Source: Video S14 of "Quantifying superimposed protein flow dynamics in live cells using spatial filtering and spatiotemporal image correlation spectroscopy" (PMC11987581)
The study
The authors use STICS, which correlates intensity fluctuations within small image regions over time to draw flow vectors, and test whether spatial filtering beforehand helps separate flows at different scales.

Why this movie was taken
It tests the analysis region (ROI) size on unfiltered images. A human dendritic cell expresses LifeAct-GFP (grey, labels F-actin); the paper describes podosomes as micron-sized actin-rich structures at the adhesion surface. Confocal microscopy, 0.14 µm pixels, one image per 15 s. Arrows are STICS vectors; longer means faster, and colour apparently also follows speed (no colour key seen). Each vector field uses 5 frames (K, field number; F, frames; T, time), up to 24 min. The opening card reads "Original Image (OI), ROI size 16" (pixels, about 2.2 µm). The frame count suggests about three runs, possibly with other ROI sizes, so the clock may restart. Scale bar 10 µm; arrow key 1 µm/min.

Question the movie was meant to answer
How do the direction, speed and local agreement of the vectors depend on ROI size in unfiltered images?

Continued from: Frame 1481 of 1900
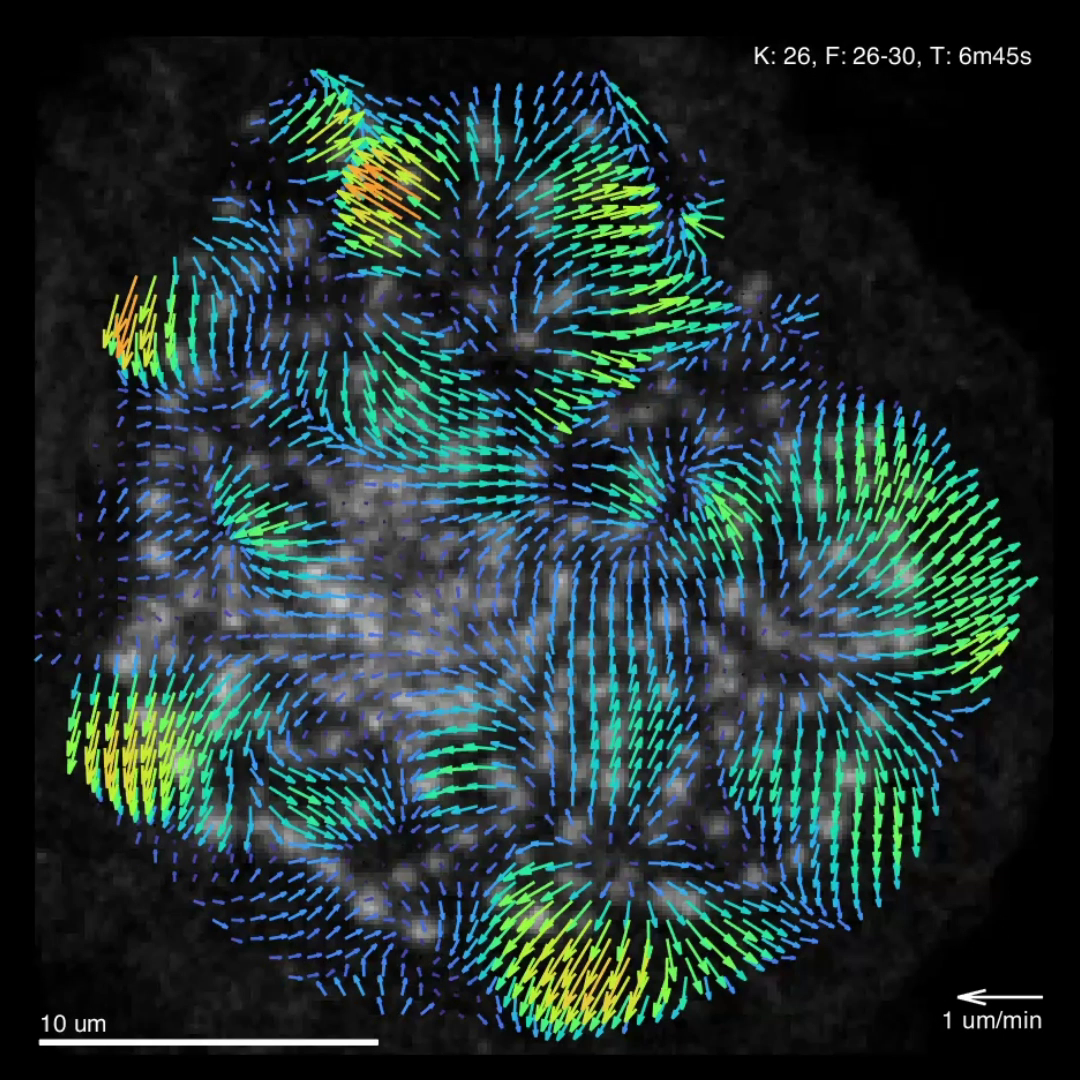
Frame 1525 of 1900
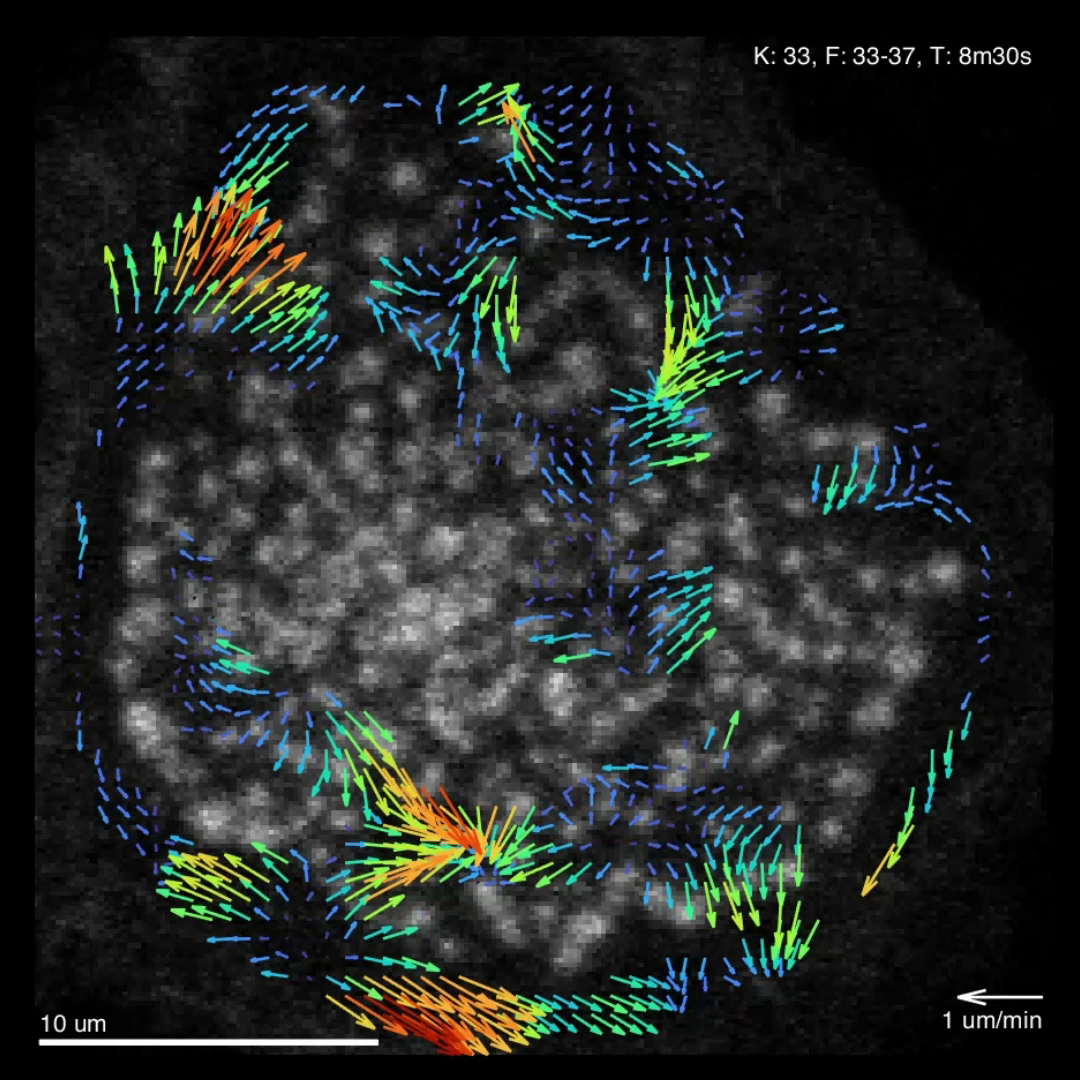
The dendritic cell keeps its podosomes in place, and the widespread flow proves short-lived. Vectors fill the interior through 7 min 45 s but have largely vanished there by 8 min, exposing a crowded field of LifeAct-GFP puncta. Domains radiating at 0.5–1 µm/min left no matching expansion of the border. The fully covered fields, 26 to 30, are exactly those that include image 30, and fields 25 and 31 leave the gaps again. Yet image 30 differs from its neighbours in neither brightness nor sharpness, so the episode probably reflects how that image tips the correlation fit rather than a pulse of actin transport. That weakens the case for a coordinated podosome wave, without excluding one.

What remains are patches along the margins, plus a new convergence in the lower interior beside an arc of podosomes, probably local assembly or loss. At the upper-left border, actin vectors reverse from mainly downward to up and inward, at over 1 µm/min, although the few podosomes that can be followed there hardly move. Their persistence over the last two fields seen is weak evidence of steady transport, because those fields share four of five images.

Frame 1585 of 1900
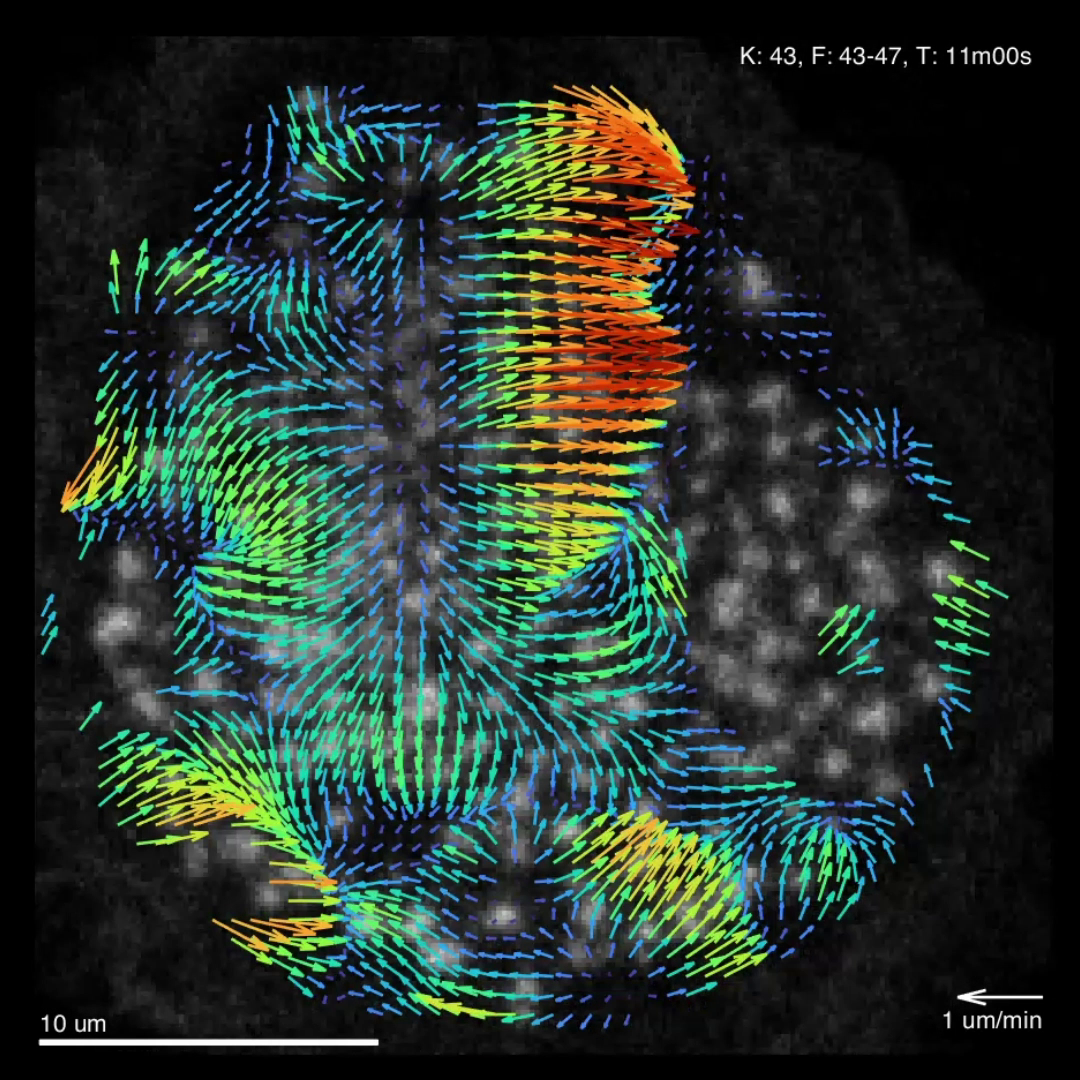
The dendritic cell's podosomes stay in place while the actin signal in its left and central interior abruptly starts to yield large-scale flow. Vectors were still mostly marginal at 10 min 45 s. Fifteen seconds later they diverge from a long central axis, with outward speed rising toward the right to above 1 µm/min and then stopping sharply beside the right-hand lobe. Podosomes between the axis and the lobe move by less than 0.1 µm/min, so this is not transport of cores. Instead LifeAct-GFP fades along the axis, by roughly a sixth since 10 min 15 s, and brightens by about half beside the notch, where the upper-right margin had been cleared of podosomes. Podosomes shrinking inside while others grow at that margin would read as outward flow. The abrupt appearance of vectors across the whole interior, between fields sharing four of five images, probably also reflects the fit crossing a threshold.

At the lower-left margin, vectors point inward and toward the base from 9 min 45 s to 11 min, spanning non-overlapping images. Puncta there neither decline in number nor dim clearly, so podosome loss does not explain this; slow local rearrangement is possible. The upper-left flow weakened and changed direction, so it was not steady.

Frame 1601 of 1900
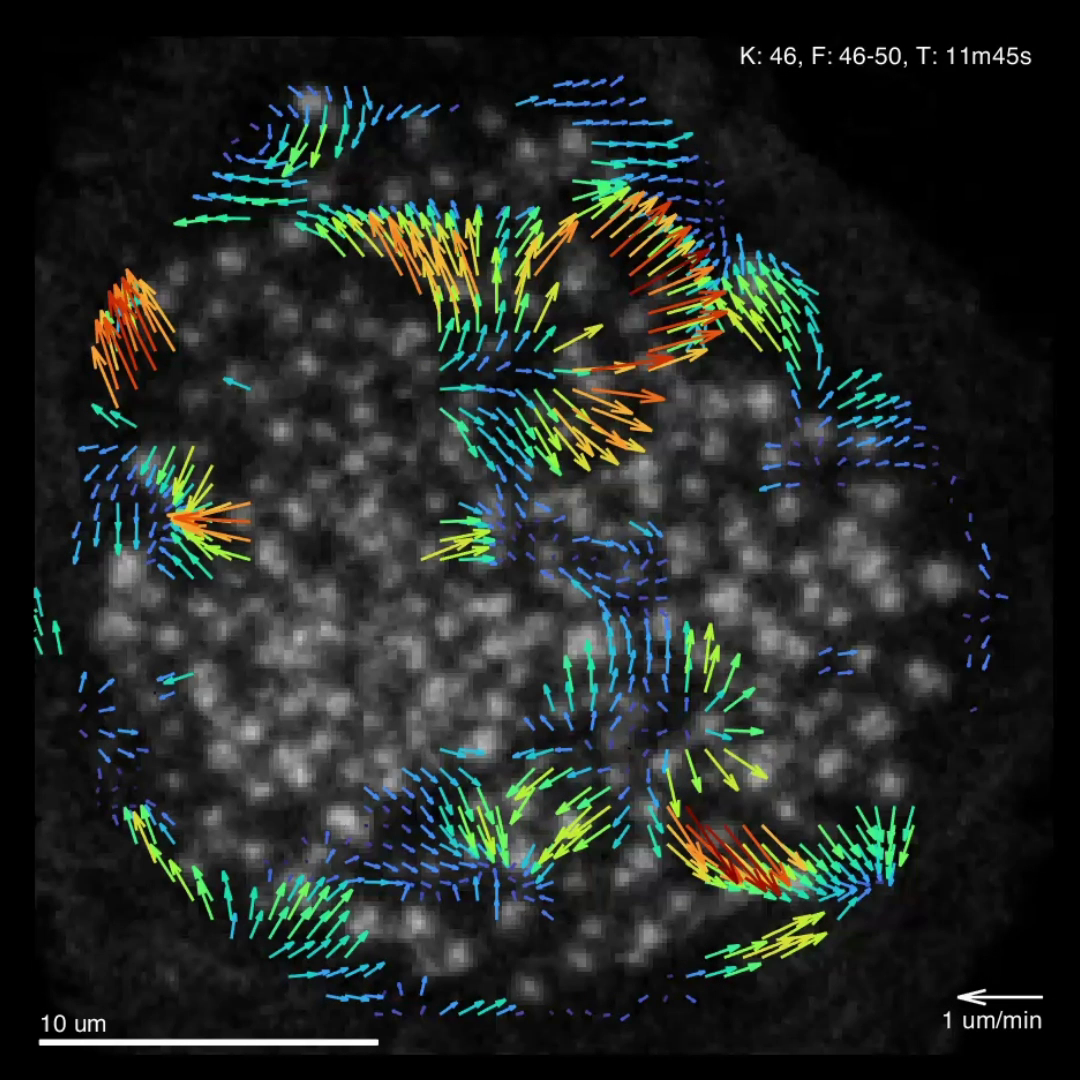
The dendritic cell is putting podosomes back along the margin above its right lobe as the interior-wide flow collapses within one 15 s step. LifeAct-GFP puncta increase in this previously cleared upper-right area, while the crowded interior shows no outward shift. The five-image windows differ by a single image, so the collapse of vectors probably means that the fit stood near failure and depended on that exact set, not that a transport process stopped.

Fast vectors persist beside the notch above the right lobe and now meet opposing ones, while a new fan diverges from a spot in the sparse upper interior over the last two fields. Actin fading in that interior while podosomes assemble beside the notch would give both, and fits the return of puncta there, but the notch fields still share images 46 and 47.

At the lower-left margin, vectors no longer point toward the base but mostly upward and inward, which weakens the case for steady pulling. At the lower right, vectors also turn, reaching above 1 µm/min, faster than the podosomes visibly rearrange.

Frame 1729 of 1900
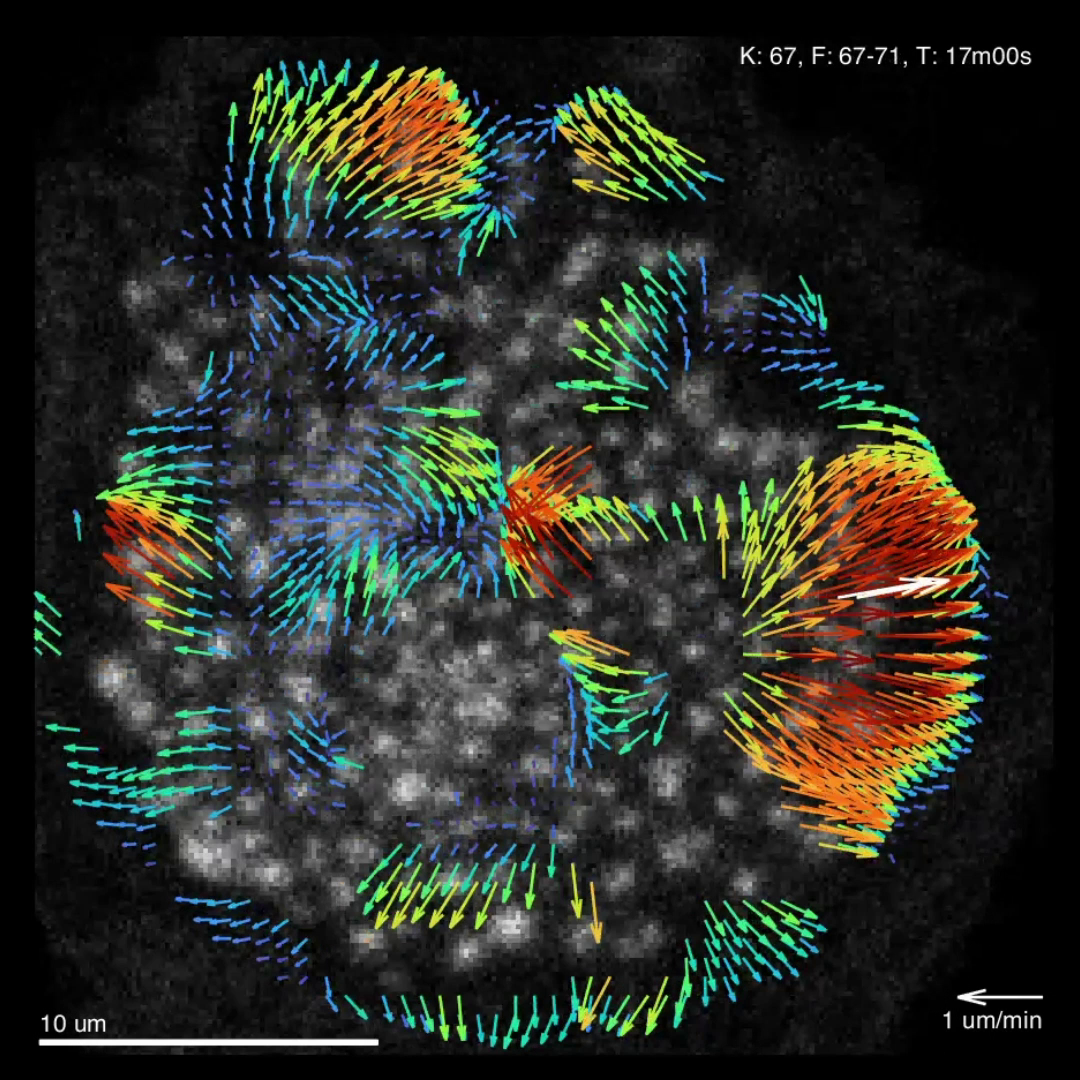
The dendritic cell loses the outermost podosomes of its right lobe and then shifts actin between the podosomes that remain. From about 15 to 16 min 30 s the puncta at the tip fade and the podosome front falls back by about 2 µm. No vector field reports this as one sustained flow. At 15 min 15 s, vectors instead swept across the sparse upper region, many converging beside the notch; a minute later they had gone.

By 17 min, outward flow of about 1 µm/min or more fills the right lobe, which at 16 min 15 s had only a marginal patch. Such transport would carry cores about one podosome width during the five images, yet the podosomes there drift slightly inward, at about 0.1 µm/min, and no protrusion shows. Over those images LifeAct-GFP in the inner lobe drops by about a third, with its puncta still present but dimmer, while puncta at the margin brighten. Actin lost from inner podosomes and gained by outer ones moves the centre of brightness outward, which is enough to produce these vectors. Exchange through the network between podosomes is possible but not shown.

The lower and lower-left margins now also point mostly outward, the latter reversing its earlier direction.

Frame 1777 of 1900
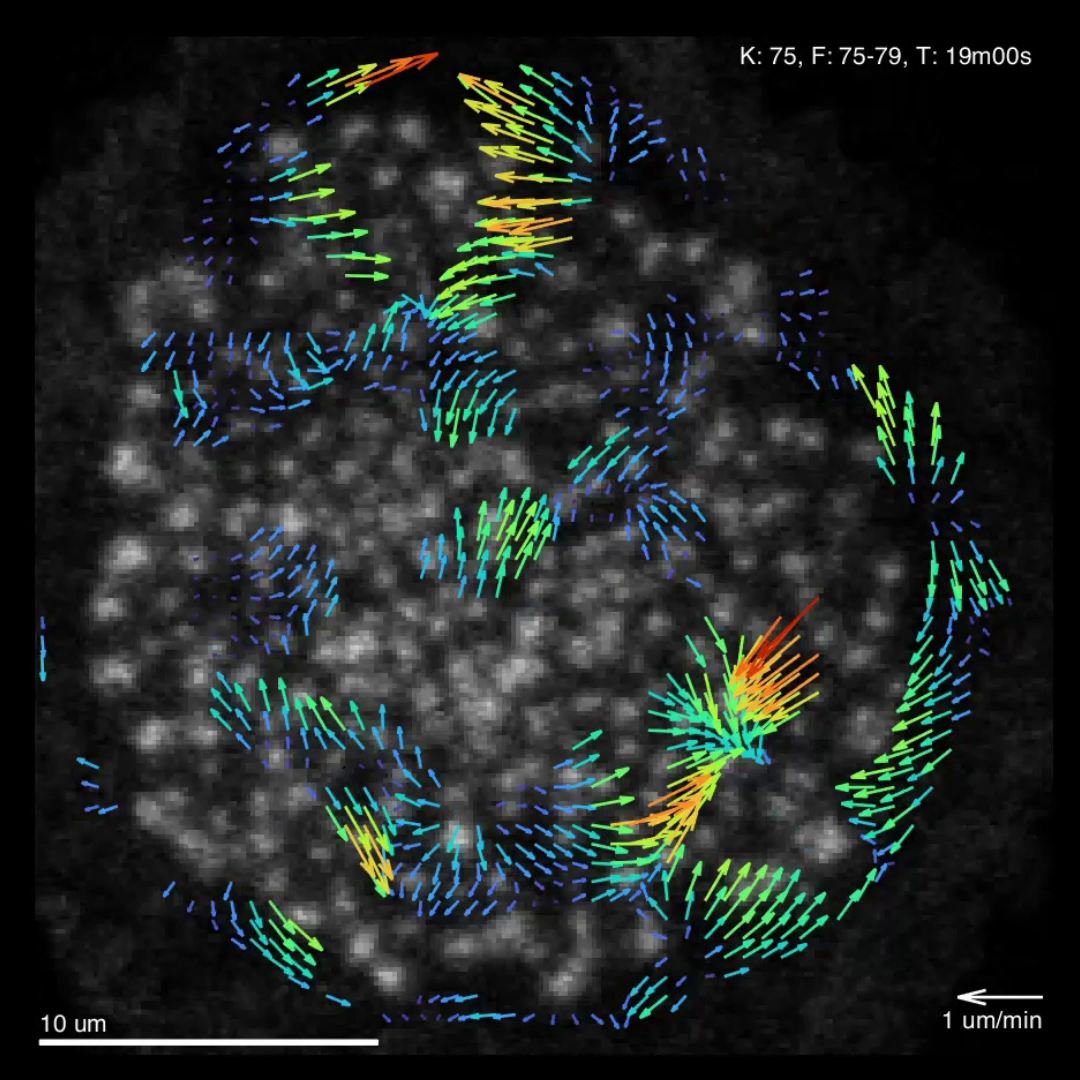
The dendritic cell's right lobe first keeps its actin concentrated in the outer podosomes, then lets it return to the inner ones, and the apparent flow reverses in step. Outward vectors still filled the lobe at 17 min 15 s, slowed by 17 min 45 s, and by 18 min 15 s many pointed inward, in a field sharing no images with the 17 min one. LifeAct-GFP in the inner lobe stays low until about 18 min 30 s and then recovers, while the margin, brightest near 18 min, dims again. The puncta themselves persist and the border of the field neither advances nor retreats to match. Local growth and shrinkage of podosomes therefore explain both directions better than transport. In dendritic cells, podosome actin is known to oscillate over several minutes, in waves that neighbours share (PMC10202956), and this exchange has a similar pace. Brightness changes oppositely in the two parts of the lobe, so a focus shift is unlikely.

At 19 min, opposing vectors meet at the lobe's inner lower side, probably from neighbouring podosomes growing and fading. Divergence near the lower centre appears at 17 min 45 s and again now, in non-overlapping images, making it a better candidate for recurring local remodelling.

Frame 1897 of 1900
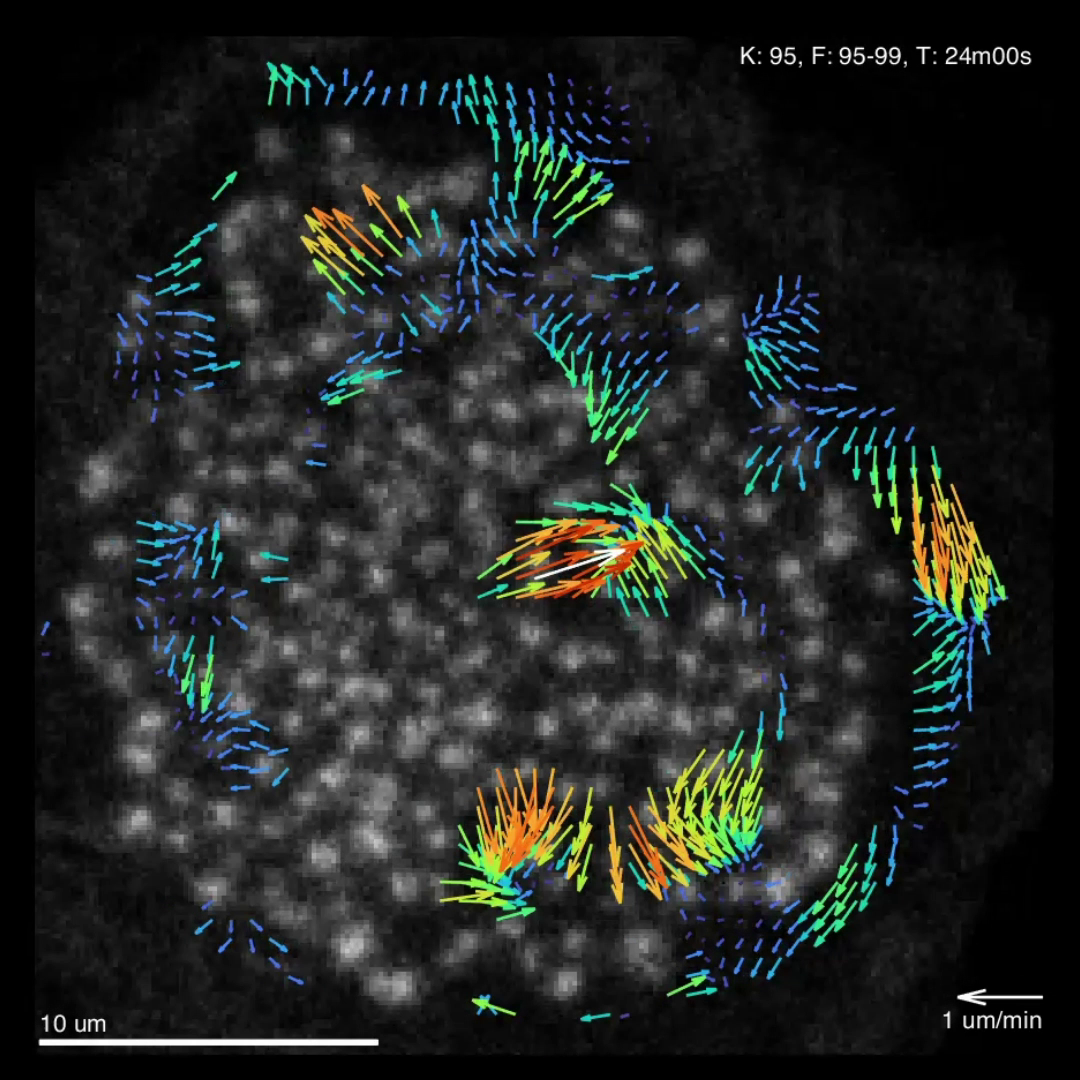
The dendritic cell ends the sequence still remodelling its podosomes locally, with the depleted right-hand tip not rebuilt and no flow common to the whole adhesive area. At 24 min the actin vectors in the sparse upper region diverge, some outward and others toward the interior. All three region sizes share this arrangement, but the smaller ones put the fastest inward vectors in the upper centre, where the largest leaves a gap and places outward ones nearby. LifeAct-GFP fades in the middle of this region and strengthens on both sides, which fits divergence, while its podosomes move inward at only about 0.14 µm/min.

Beside the centre, vectors converge in nearly the same place at 21 min 30 s and 24 min, from non-overlapping images, but not between. A convergence at the right lobe's inner lower side also recurs within about 2 µm between 19 and 23 min. Repeated growth and loss of neighbouring cores could produce both; no pile-up of LifeAct-GFP shows, so sustained transport is unlikely. Lower-centre actin points inward near 22 min and toward the base now, so the divergence I favoured there did not persist. Centre-left actin brightens by about a fifth between 22 and 23 min and fades again, a local pulse within a steady field.

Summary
The dendritic cell grips its substrate through more than two hundred podosomes, actin-rich cores that, from other work, are built by Arp2/3, ringed by integrins and adaptors, and linked by actomyosin. LifeAct-GFP shows it rebuilding this field for 24 min: the number of puncta stays near 230, but the pattern is unrecognisable after about 15 min. The whole field drifts by only about 0.7 µm, while its borders change more. The right-hand tip and base advance by 1–2 µm in the first ten minutes as the upper-right margin empties. Puncta return to the upper right by about 13 min, and the right tip falls back by about 2 µm between 15 and 16 min 30 s. The centre-left patch fades gradually, with local brightness pulses lasting minutes.

Apparent flows are brief. Near-complete coverage at 6 min 45 s to 7 min 45 s is gone by 8 min; an interior-wide flow at 11 min collapses within 15 s; outward flow in the right lobe at 17 min reverses by 18 min 15 s. Podosomes do not travel with these flows, and no focus change accompanies them. Actin being lost from some podosomes and gained by others explains the right-lobe flow well.

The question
The movie answers this largely. With 16-pixel regions (541), vectors cover nearly the whole cell, are mostly well below 0.5 µm/min, and agree over about 2 µm or less. With 32 pixels (693–1265), coverage and speeds are similar but agreement extends to about 4 µm. With 64 pixels (1325–1897), domains span 4–10 µm, vectors often reach 1 µm/min, and about half the crowded interior has gaps (1601, 1897); 1481 is an exception. The gaps may reflect fit rejection as well as region size. Overlap between regions builds in some agreement. At 24 min, outward and inward vectors divide at different places as region size changes (629, 1261, 1897). Podosomes typically move 0.2 µm/min or less, so the fast large-region vectors do not report the motion of cores. A companion recording of this cell is stamped at 10 s per image instead of 15 s, so absolute rates are uncertain.

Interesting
First, actin shifts between inner and outer podosomes of the right lobe. The inner ones lose about a third of their LifeAct-GFP by 17 min 15 s while the margin brightens, and the reverse follows by about 19 min, without cores moving outward. Other work describes podosome oscillations over several minutes, coordinated in waves (PMC10202956). Confidence in the brightness exchange is high, in a shared wave moderate. Imaging vinculin and a membrane marker with LifeAct, with and without myosin II inhibition, would test whether tension coordinates it.

Second, the right tip holds its advanced podosomes until about 15 min, then loses them within roughly 90 s. Abrupt joint loss suggests a shared local signal or a fall in adhesion. The loss is well supported, its cause unknown. Following the lamella and integrins at 2–5 s intervals would show which fails first.

Third, full coverage at 6 min 45 s to 7 min 45 s occurs in exactly the five fields containing image 30, although that image looks ordinary in brightness and sharpness. Large-region coverage is therefore fragile, and gaps are poor evidence about podosome synchrony. Confidence is moderate. Repeating the analysis without that image, and on time-shuffled images, would test this.

